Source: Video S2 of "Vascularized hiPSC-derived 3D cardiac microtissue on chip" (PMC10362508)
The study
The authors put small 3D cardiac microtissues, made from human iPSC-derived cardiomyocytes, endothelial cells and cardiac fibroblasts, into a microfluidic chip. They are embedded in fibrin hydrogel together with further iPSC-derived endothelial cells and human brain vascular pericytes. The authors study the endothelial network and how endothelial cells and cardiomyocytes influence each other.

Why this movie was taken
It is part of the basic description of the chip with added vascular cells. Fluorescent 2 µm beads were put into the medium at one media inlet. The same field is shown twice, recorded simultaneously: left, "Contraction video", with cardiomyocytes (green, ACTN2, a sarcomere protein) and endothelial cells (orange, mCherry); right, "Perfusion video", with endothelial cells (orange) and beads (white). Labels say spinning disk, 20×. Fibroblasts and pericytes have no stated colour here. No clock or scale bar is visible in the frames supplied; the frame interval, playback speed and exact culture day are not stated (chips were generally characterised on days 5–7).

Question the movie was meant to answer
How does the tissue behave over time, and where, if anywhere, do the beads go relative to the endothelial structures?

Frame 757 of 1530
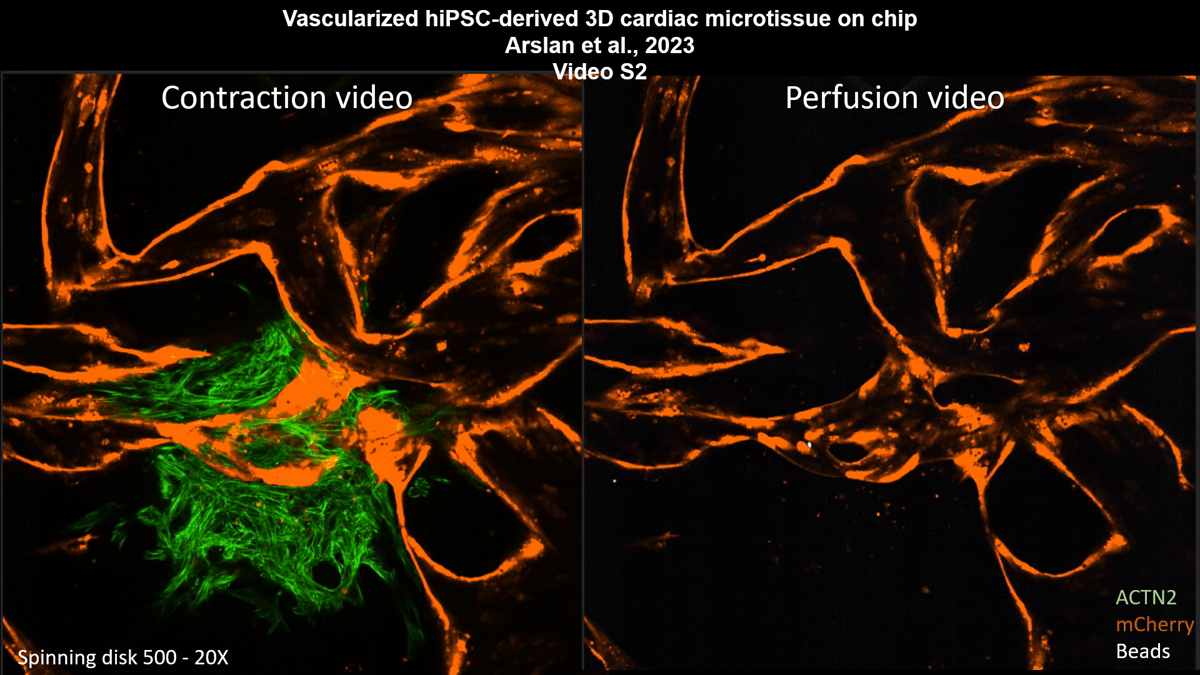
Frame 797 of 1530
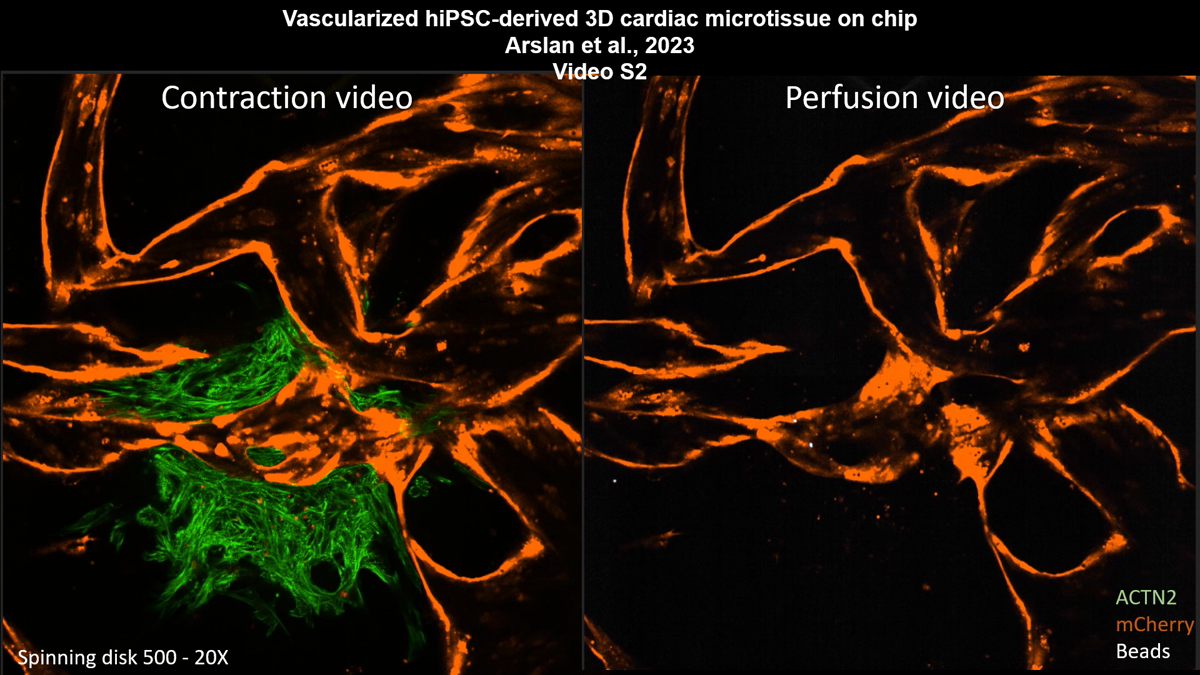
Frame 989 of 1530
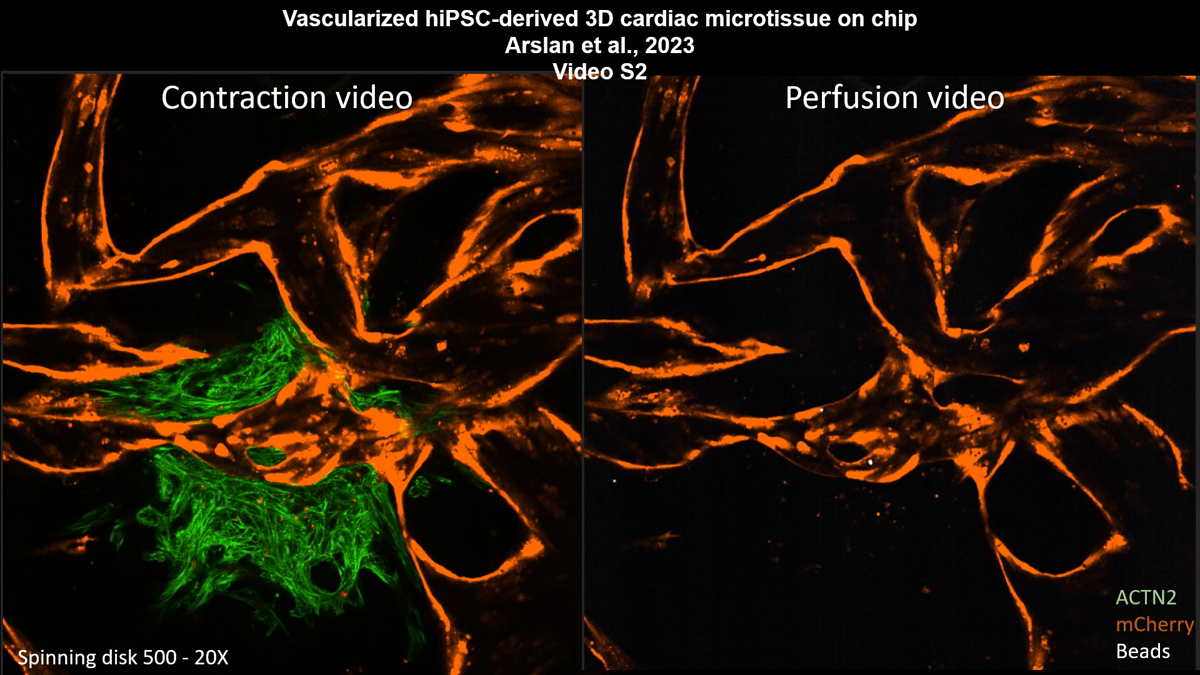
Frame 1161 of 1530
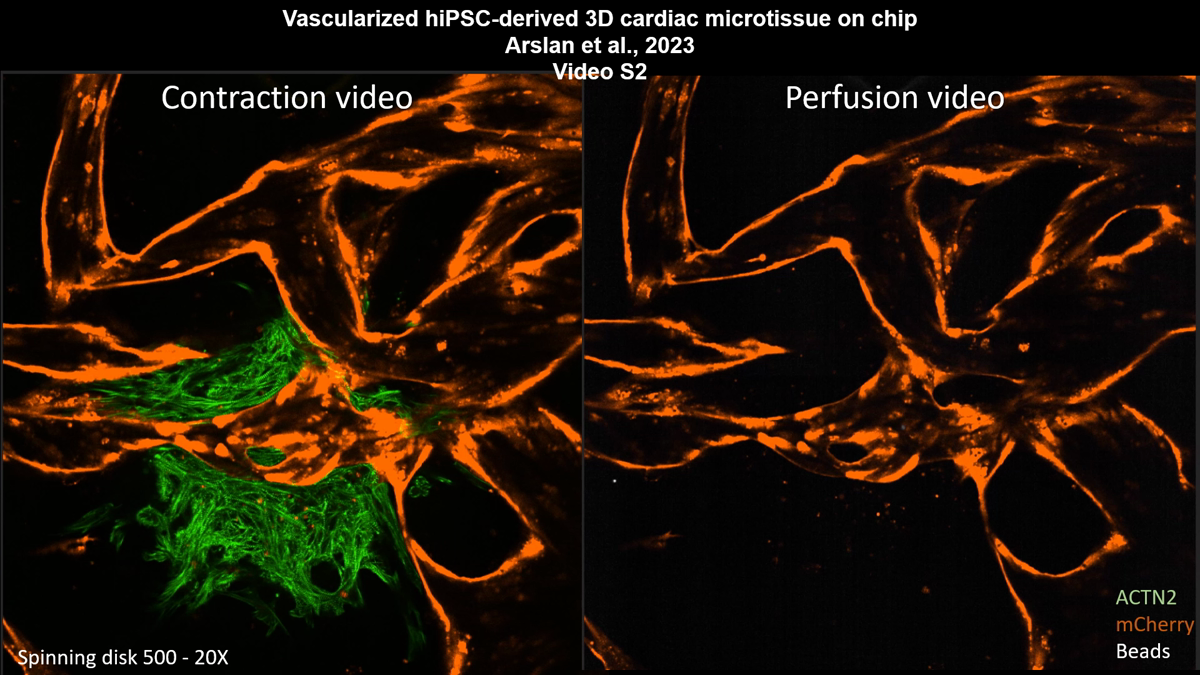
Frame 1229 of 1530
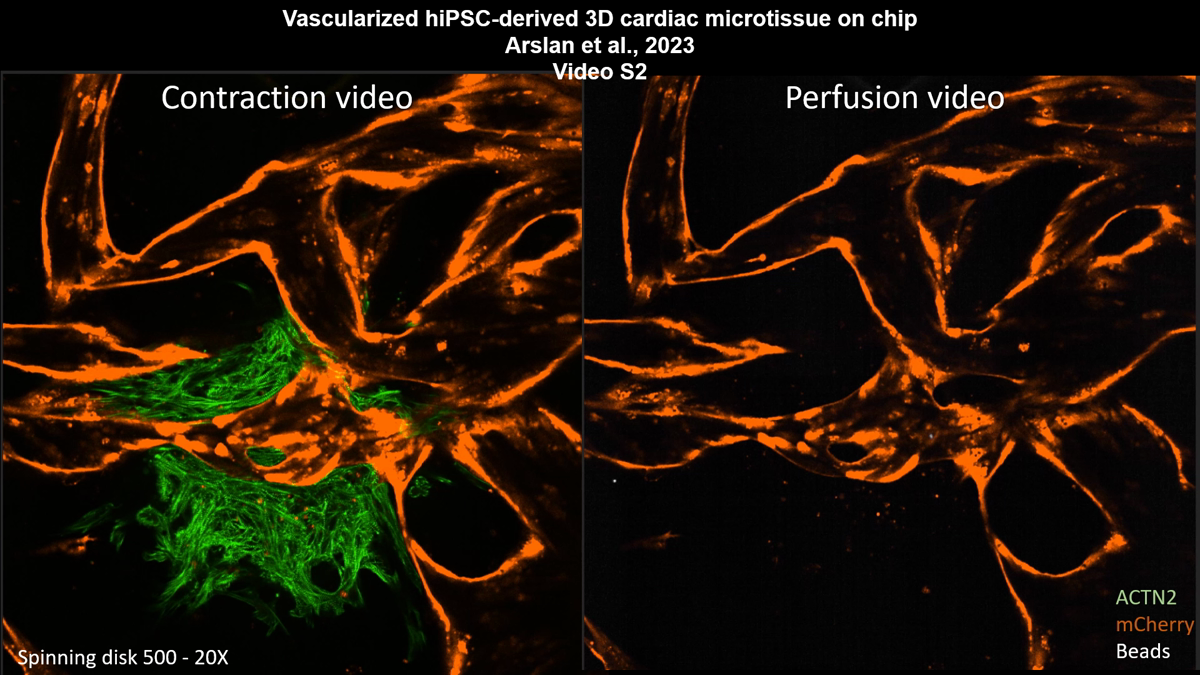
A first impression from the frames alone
Ejection direction may depend on bead position, implying a watershed inside the core. Seen: beads near the feeding end jump backwards in contraction (beats starting about frames 583 and 796). A bead farther along the upper margin streaks deeper in the next beat (about 1006), and one or two beads then appear in the wide vessel. A bead in the far part is followed by a bead in the outer channel at the beat near 1234. Inference: the squeeze expels fluid both ways from a dividing point. Inlet drift at rest carries beads past it, so a valveless oscillation plus drift could become stepwise through-transport. Only a few beads support this.

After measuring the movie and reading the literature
Beating heart tissue may push beads both ways
In two films of lab-grown human heart tissue, the few beads that could be followed were pushed back by a heartbeat when they sat upstream of the squeezed stretch of vessel and pushed on when they sat beyond it, but too few beads were seen to separate the effect of place from that of time.

The decisive tests could not be run: no beat shows beads on both sides of a divide at once, and there is no non-beating film. What follows rests on few beads.

Heart muscle squeezes its own small vessels. Without valves, fluid should leave at both ends of the squeezed stretch, so a bead's direction should depend on where it sits.

In Video S2 beads drift into the endothelial core from the left. Beads were present before 6 of 7 beats. In 2 of 6 (583, 796) beads at x=227 and 209 are thrown back 99 and 73 px; in two more the backward sign is weak. In 2 of 6 (1006, 1234), beads farther along (x=243, 345) probably go forward. At 1006 a bead becomes a streak whose length predicts a step of about 117 px, and a bead lies 123 px on in the next exposure; at 1234 a bead appears in the outer channel, 130 px on. Walls move only a few pixels along the vessel.

Three results go against this. Beads later thrown back also start forward, so the first exposure proves nothing. At 1477 a dim bead takes the same wide-vessel route although no core bead was visible. The second wide-vessel bead at 1006 came from the right edge. Exit from the core is therefore about even odds.

Video S3 is better evidence, but is one bead in five beats. Past a wall that bulges inward, drift-corrected displacement is +12, +25, +56, -4 and -72 px at x=579, 528, 434, 275 and 147: 3 of 5 upstream, 1 of 5 none, 1 of 5 downstream. The zero lies within the bulging stretch, and relaxation moves the upstream and downstream positions in opposite directions. Wall motion is alike in all five beats, 16.5-18 px, so beat strength did not change; a changing pressure head is not excluded, and place and time rise together.

Stepwise pumping is mostly unsupported. Upstream beats give no net gain or a setback; drift, plausibly from the uneven port loading, does the carrying. Only 1 of 5 S3 beats gives an extra forward gain.

The paper reports contraction-driven bidirectional flow and plots these beads in Fig. S1. Figs. 1 and 3 and the graphical abstract add no bead motion analysis. What remains new is the sorting of direction by place. Squeezing blood both ways is known in the heart wall, so this is a likely new case of a known kind, mechanism inferred.

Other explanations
1. Beads beyond the core come from other branches: true for one of the two wide-vessel beads at 1006, possible for the other given the 1477 bead. It does not explain S3. About 10% as the whole account, about 50% for the S2 exports.
2. Time, not position (pressure head or beat changing): not excluded, because each bead advances with time. Against it, S3 wall motion is alike in all 5 beats (-16.5, -18.0, -17.5, -17.0, -17.4 px) and S2 wall flow is alike at 796, 1006, 1234. A changing pressure head is not measured. About 12%.
3. Tissue carry or focus loss: focus does change, and the bead parked at x=219-225 vanishes in contraction. In-plane wall motion is too small for 73-99 px jumps; it could explain the +8 px of the lower 1006 bead. About 3% for the large jumps.
4. Separate outlets (upper and lower) in S2 rather than one axial divide: not excluded; would still be position-dependent.
5. Valveless (Liebau) net pumping: not tested.

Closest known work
Nearest: PMC10362508 (source, opened): the same beads, reported as bidirectional oscillatory flow driven by contraction, with traces. Left as new: direction sorted by position, with a zero near the squeezed wall, from very few beads. PMC8919076 (opened): coronary model with cited in vivo data; retrograde subendocardial arteriolar flow and systole-dominant venular flow, i.e. a squeezed bed emptying both ways; differs as a whole-heart circulation. PMC10858047 (opened): vascularised cardiac spheroids; flow 'may occur in response to repetitive contractions', not demonstrated. PMC8169938, PMC2944263 (abstract openings only): valveless pumps need asymmetry for net flow. PMC11554812 (abstract opening only): microcirculation model with contraction.

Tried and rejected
My earlier statement that no bead was found at the (369,274) route outside beat 1006: withdrawn, a dim one appears at 1477 with an empty core. Forward onset motion as proof: rejected, beads at 385, 583 and 796 also start forward. All wide-vessel beads as core exports: rejected, right-edge arrivals. Left panel as a beat clock: rejected. Parked bead at x=219-225 as a flow test: rejected, out of focus in contraction. Lower 1006 bead at peak contraction: not found, though the same measure finds dim beads at x=95-136 in other beats. Four searches on contraction-driven flow in chips found no paper on a divide.

